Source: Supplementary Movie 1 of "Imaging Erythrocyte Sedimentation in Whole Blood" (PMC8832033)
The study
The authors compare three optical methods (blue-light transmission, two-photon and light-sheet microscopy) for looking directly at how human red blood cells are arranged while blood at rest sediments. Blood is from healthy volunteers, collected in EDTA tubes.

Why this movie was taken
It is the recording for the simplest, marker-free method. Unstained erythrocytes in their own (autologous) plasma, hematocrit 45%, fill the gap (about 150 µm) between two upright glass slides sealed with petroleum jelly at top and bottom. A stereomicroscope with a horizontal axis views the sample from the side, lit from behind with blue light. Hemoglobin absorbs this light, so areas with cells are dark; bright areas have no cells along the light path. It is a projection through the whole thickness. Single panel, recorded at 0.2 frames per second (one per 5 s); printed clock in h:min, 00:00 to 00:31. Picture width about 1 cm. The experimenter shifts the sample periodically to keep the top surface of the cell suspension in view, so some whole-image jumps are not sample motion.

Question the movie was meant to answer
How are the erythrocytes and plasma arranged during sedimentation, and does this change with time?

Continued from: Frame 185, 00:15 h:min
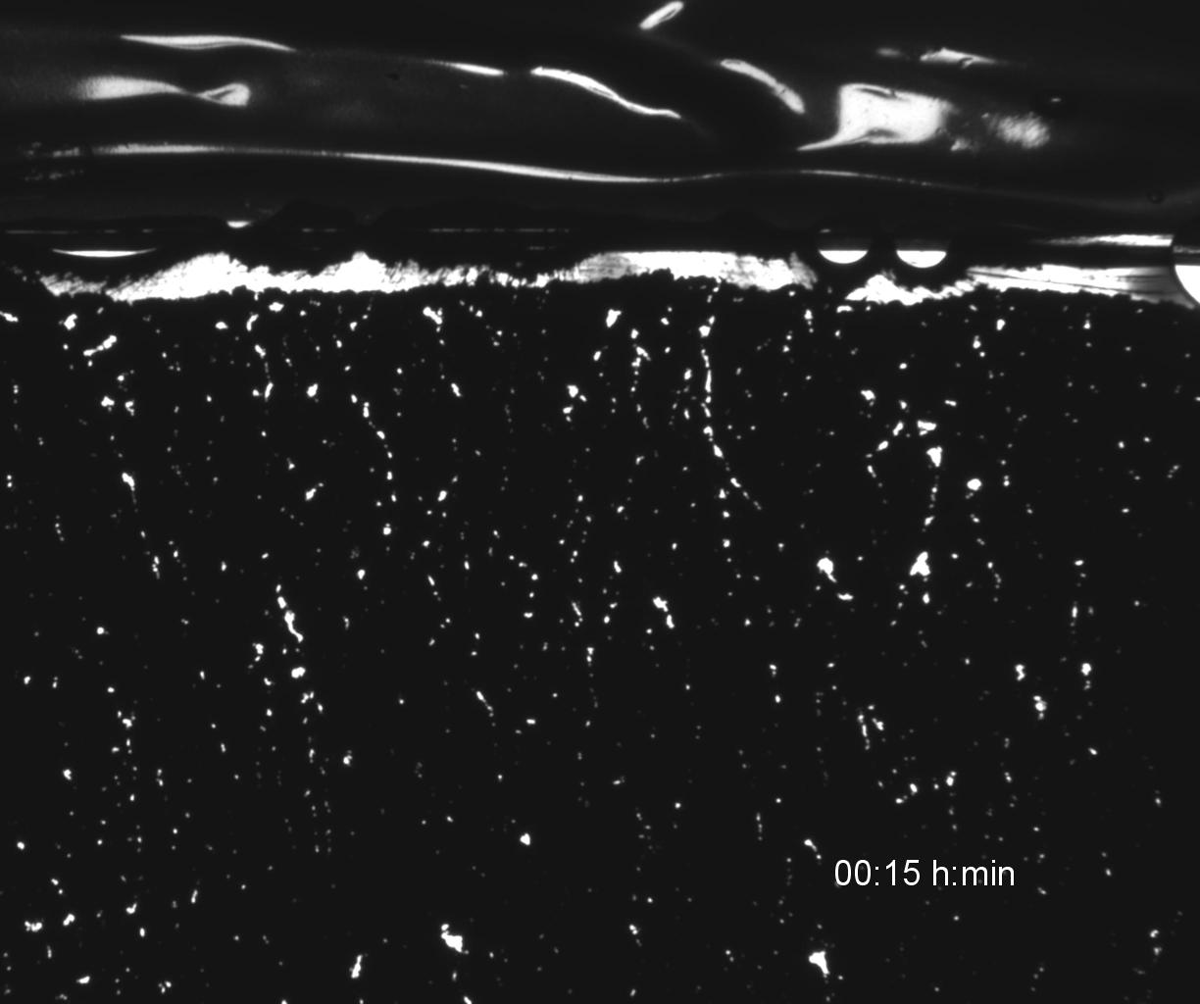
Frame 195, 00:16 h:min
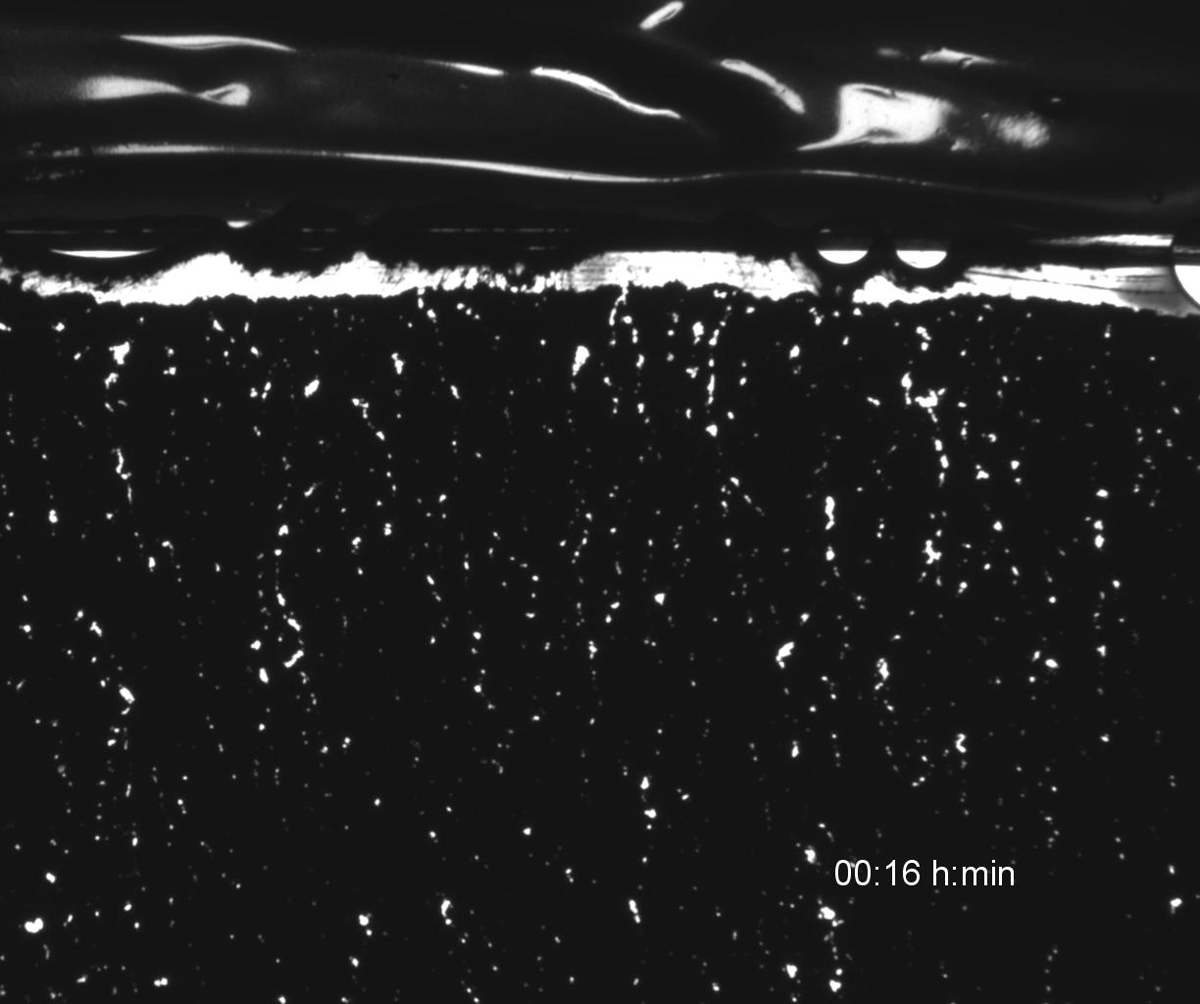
The erythrocyte network passes plasma upward in pulses along shared tracks, each stretch swelling and then narrowing behind the pulse. On the beaded trail noted earlier between two pockets, the lower pocket shrinks and breaks into beads first. The stretch above then fuses into a short continuous channel for about 15–20 seconds, before it too breaks up as small gaps appear above it. This upward order supports transfer of plasma over cells merely drifting across the path, although overlap hides whether the stretch shuts or only thins. Pressure probably parts weakly bound rouleaux, which settle back at least partly once the pulse has passed.

A neighbouring pocket climbs about 0.5 mm (roughly 9 µm/s), stretching out as it goes. Closer to the surface, another path opens directly into the plasma layer. The former long channel stays fragmented, but its upper part remains open as beads, so closure was incomplete. The plasma layer fills in at its margin and deepens by some tens of micrometres, as the erythrocyte surface recedes far more slowly than pockets rise.

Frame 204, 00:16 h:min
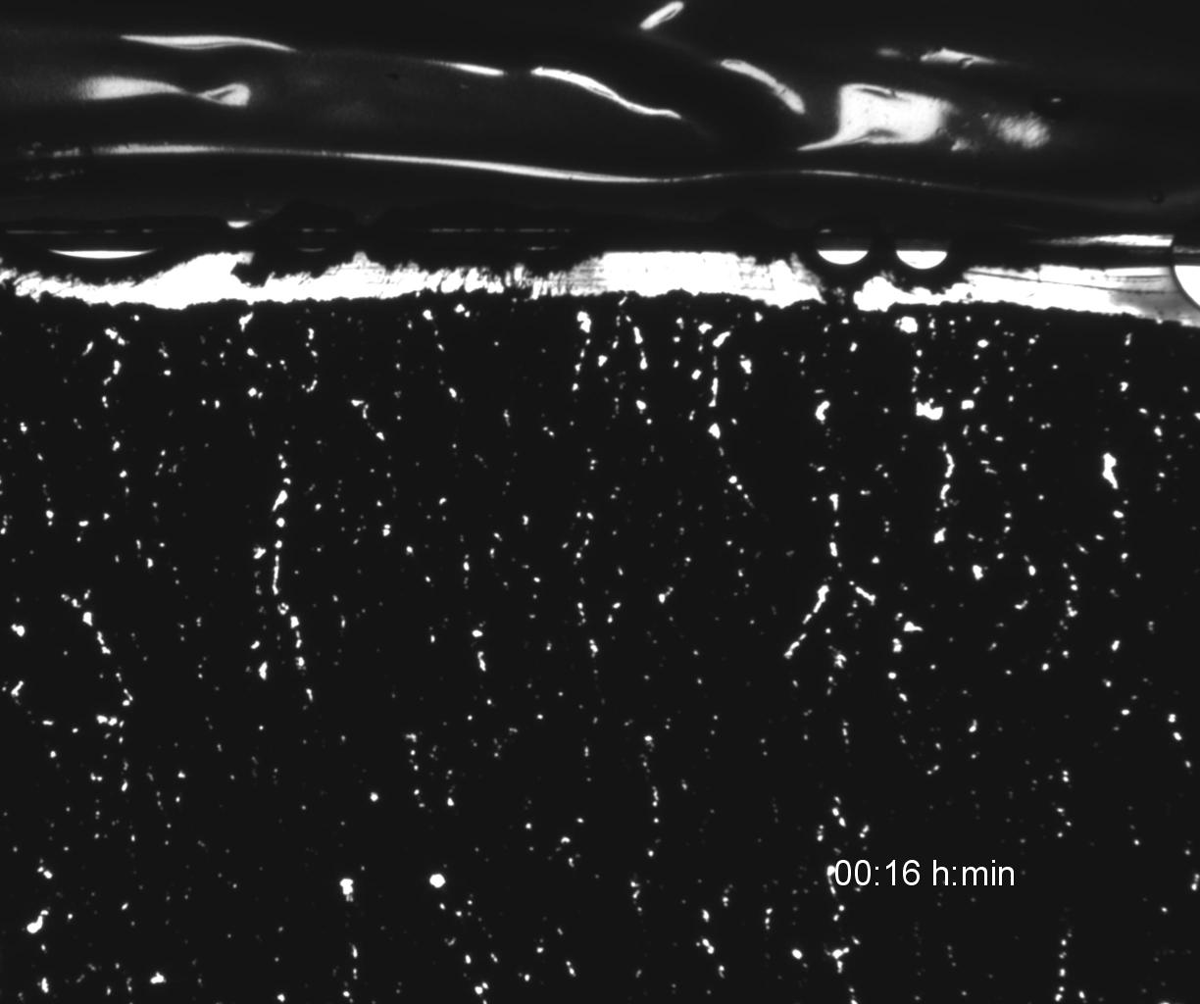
The erythrocyte network is gathering plasma from neighbouring tracks into a shared outlet. An obliquely placed pocket lengthens upward into a narrow channel while a second branch opens from the other side, and the two converge below an existing vertical track, like tributaries. That track's large upper opening shrinks, and a new pocket appears nearly 1 mm above it, so plasma was probably passed on, though cells hide the stretch between. Merging would suit drainage because a wider path resists flow less, so it draws plasma from pores around it. Since this is a projection, the branches could also cross at different depths.

Near the cell surface, a pocket climbs about 0.5 mm to just beneath the plasma layer, while the node below it dwindles and then refills in place. This supports repeated pulses through fixed bottlenecks, where rouleaux probably hold plasma back. Meanwhile, the erythrocyte surface recedes only some tens of micrometres.

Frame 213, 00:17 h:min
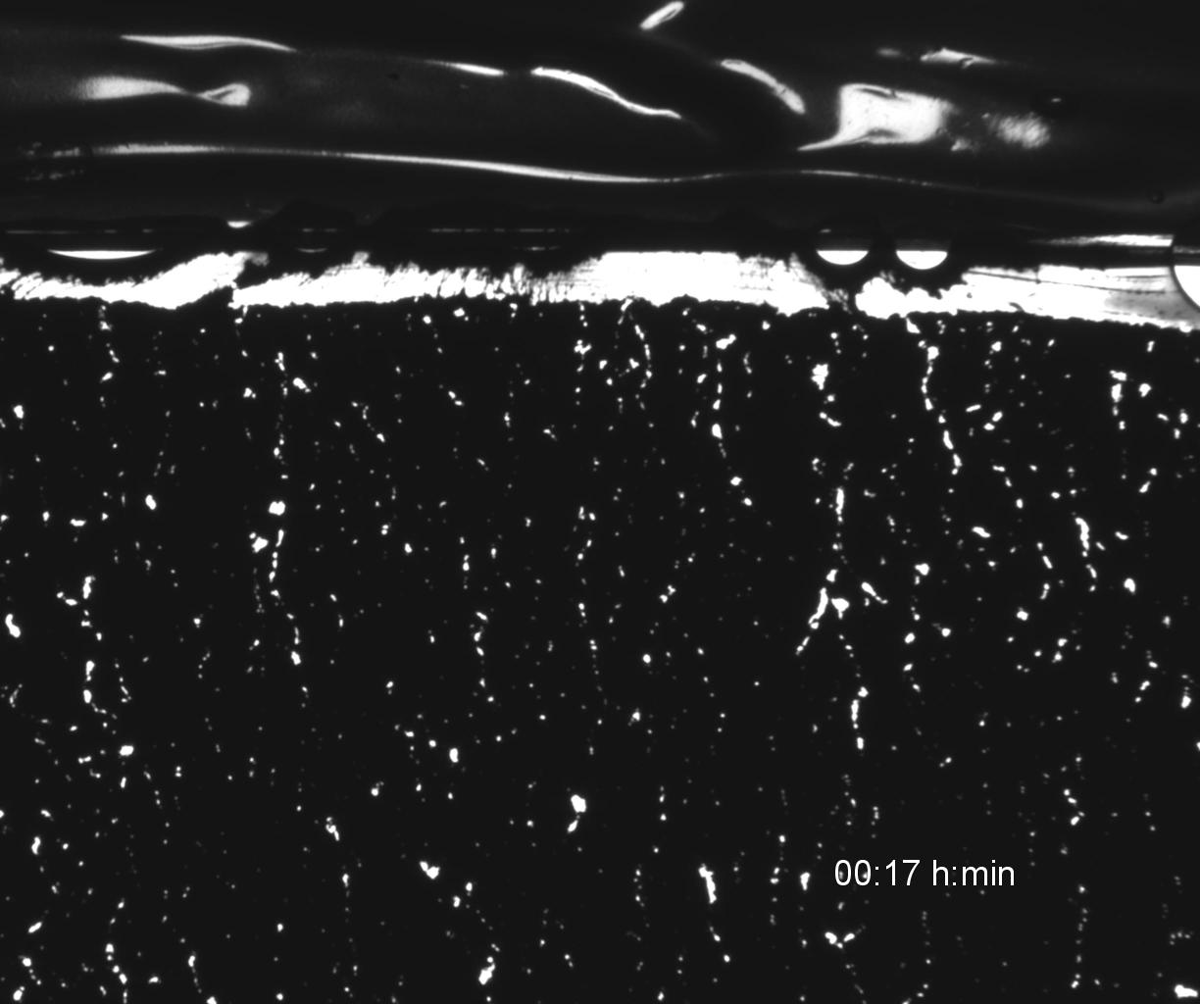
The erythrocyte network completes another discharge into the plasma layer. Just below the cell surface, the pocket held at a bend stretches upward and fuses with the gaps above into a channel about 0.5 mm long. Its top opens into the layer within about 25 seconds, then the channel thins back to beads along the same curve. The widening travels upward before the narrowing, so plasma probably emptied out and the rouleaux walls relaxed inward.

At the shared outlet, the right-hand branch draws out into a fine string of beads that curves into the main track, then breaks up. This makes a true junction more likely than two paths crossing at different depths. A swollen node then appears in the fork, and a third track lights up directly beneath it with a rising pocket, so the outlet is probably being refilled from deeper cells. Farther along, another pocket climbs several hundred micrometres and splits into beads. The cell surface recedes only slightly, and one gap in the plasma layer closes.

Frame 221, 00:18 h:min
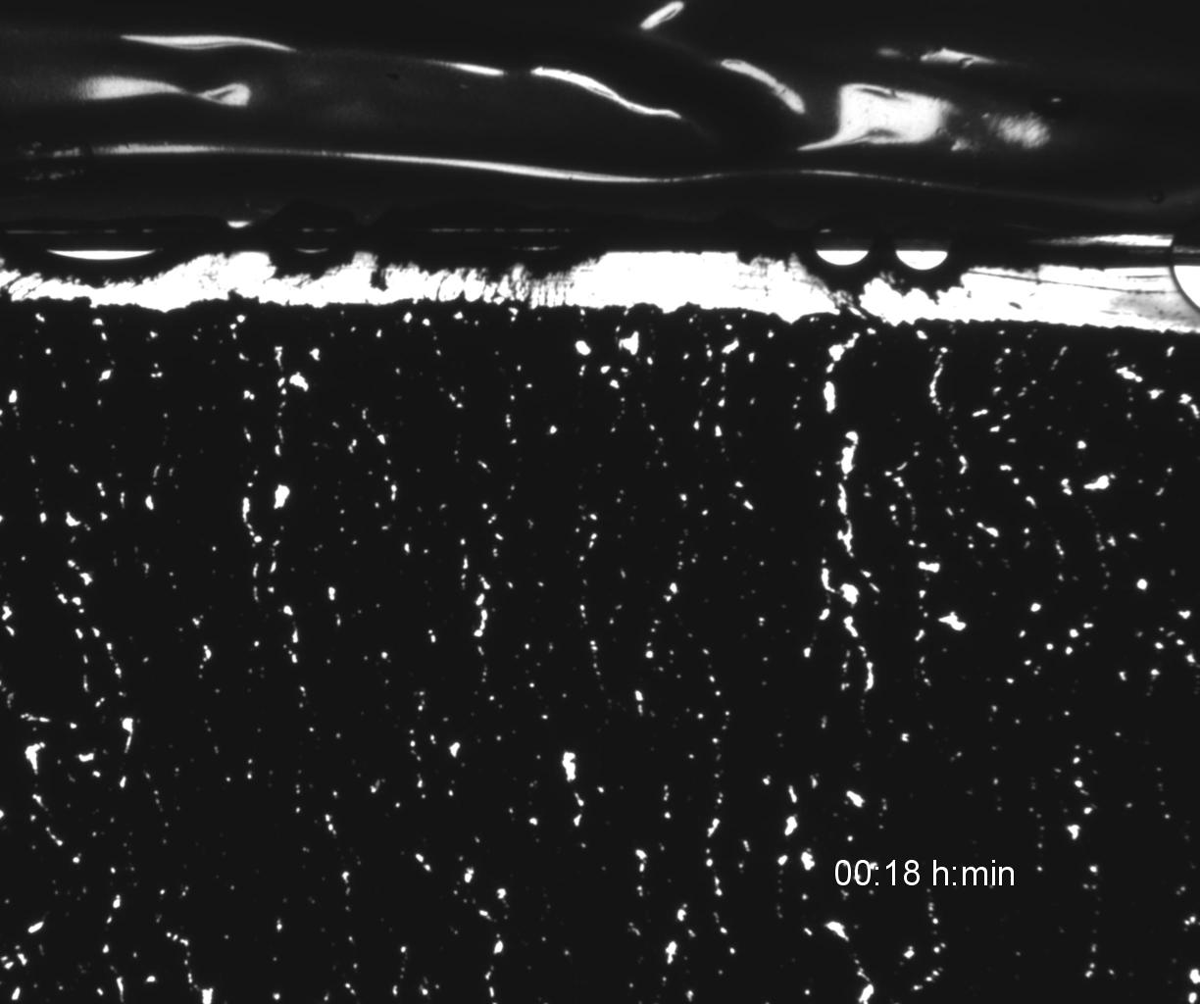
The shared outlet refills from below and opens into the widest plasma pathway since the 14-minute channel. The third track first lengthens upward into the fork. The trunk then fuses into a nearly continuous channel about 1 mm long, and finally the pocket above it stretches toward the plasma layer. This upward order supports the earlier idea that deeper plasma feeds the outlet. A dark gap of about 200 µm still separates trunk and upper pocket, probably a remaining bridge of rouleaux or cells hiding the passage.

As the trunk swells, the side branches and the lower end of the third track dwindle to beads, as expected if their plasma has moved on. Tracks to the right of the outlet also thin and fragment. They may have emptied or lost plasma to the outlet, but no link between them is visible.

Deeper, one pocket rises about 0.3 mm (roughly 7 µm/s), while another breaks into a long beaded trail. The erythrocyte surface drops only slightly, and the cell-filled gap in the plasma layer above the outlet narrows.

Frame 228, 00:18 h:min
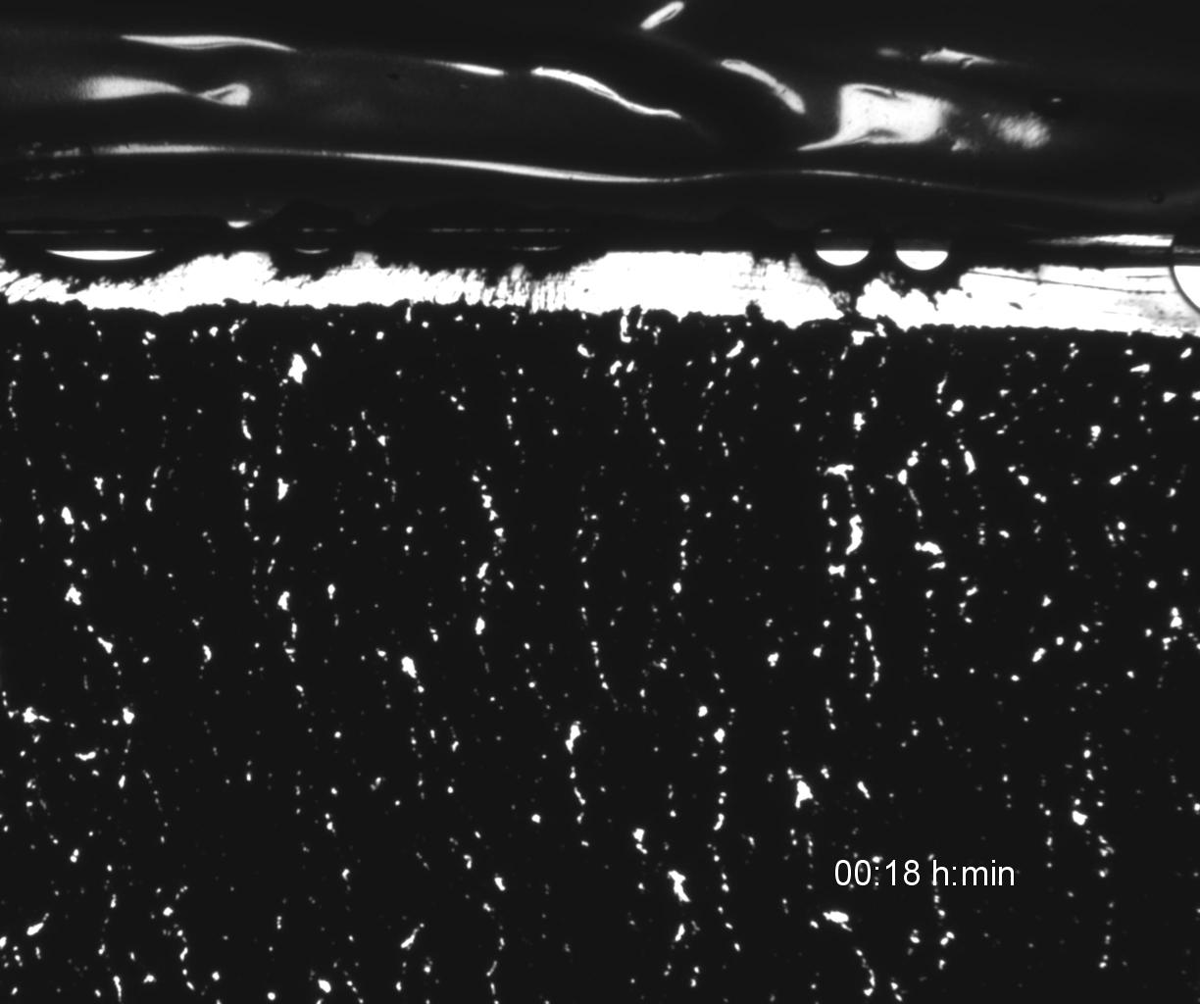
Erythrocytes and plasma now exchange places visibly inside the plasma layer too. A clump of cells roughly 100 µm across leaves the underside of the seal and falls about 0.4 mm through clear plasma in some 15 seconds (25–30 µm/s), landing on the cell surface. Single erythrocytes are known to sink at around 1 µm/s or less, so this one is surely an aggregate. Its larger size raises its weight more than its drag. The main cell surface recedes only slightly, because its connected network must drain to sink.

Below, the outlet discharges. The upper pocket stretches to the plasma layer and then dwindles, while the trunk breaks into beads and small gaps appear in the dark bridge above it, favouring a passage through that bridge. A fresh elongated pocket then moves up from the fork by about 0.5 mm, so refilling probably begins before the trunk has fully emptied. Cells still bridge part of the plasma layer above the outlet.

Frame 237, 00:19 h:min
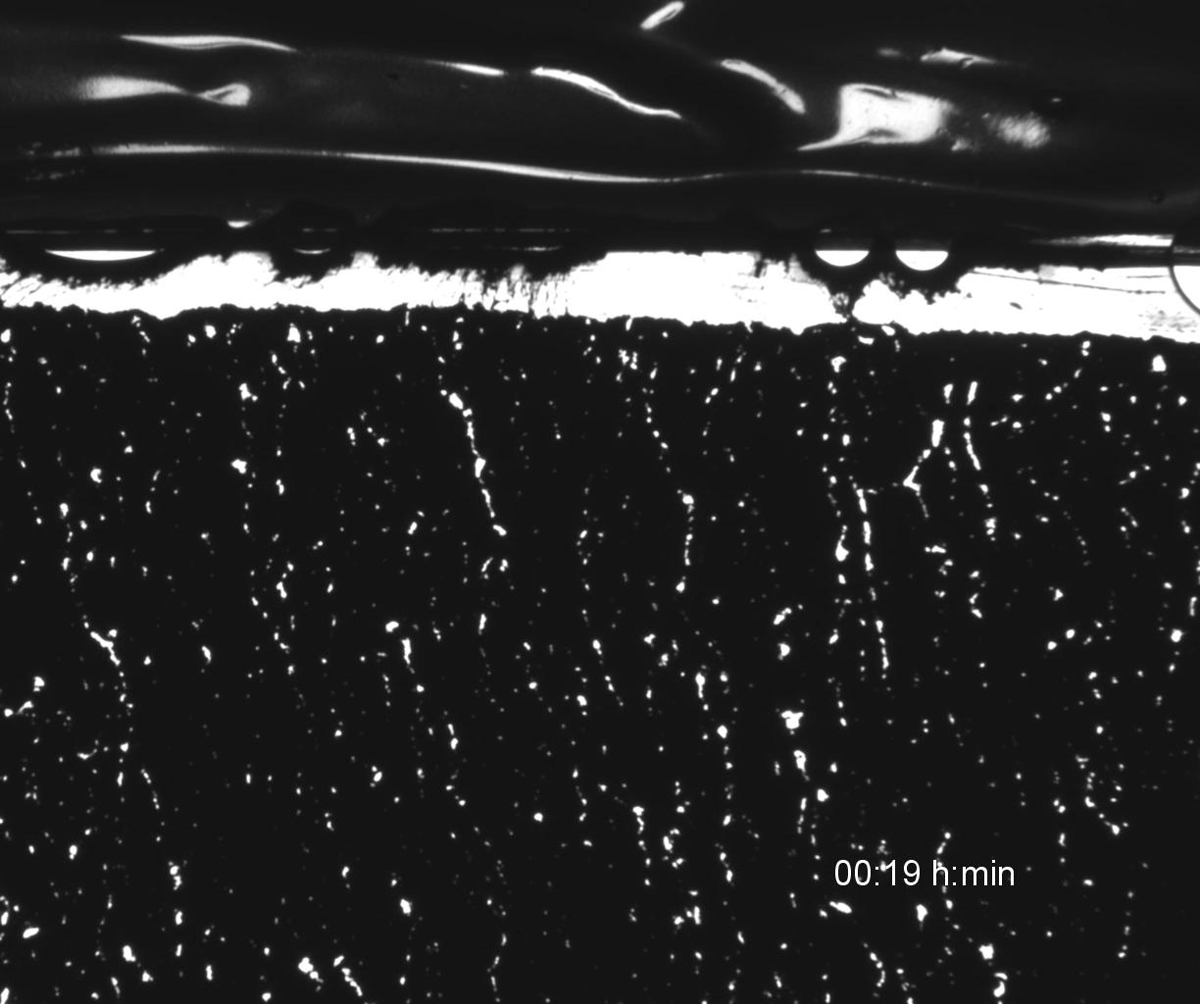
The erythrocyte network recharges the shared outlet from below, while neighbouring tracks open their own routes upward. The elongated pocket in the outlet's trunk first stretches upward and breaks into beads. Gaps along its right-hand branch then fuse from below into an almost continuous channel about 1.5 mm long. Discharge before refilling again suggests that plasma pressure parts the rouleaux, which close behind the pulse.

To the right, a pocket at a bend lengthens obliquely upward beside a second stretching track. A few faint gaps now lie between this bend and the trunk, hinting at a side connection not seen before, though overlap at different depths could produce them. Left of centre, another track fuses into a channel whose upper end rises about 0.7 mm but stops short of the plasma layer.

Deeper, a pocket rises about 0.5 mm, then nearly stalls while staying swollen, probably behind a tight bridge of cells. The cell surface recedes by some tens of micrometres and becomes smoother, as small clumps merge into it.

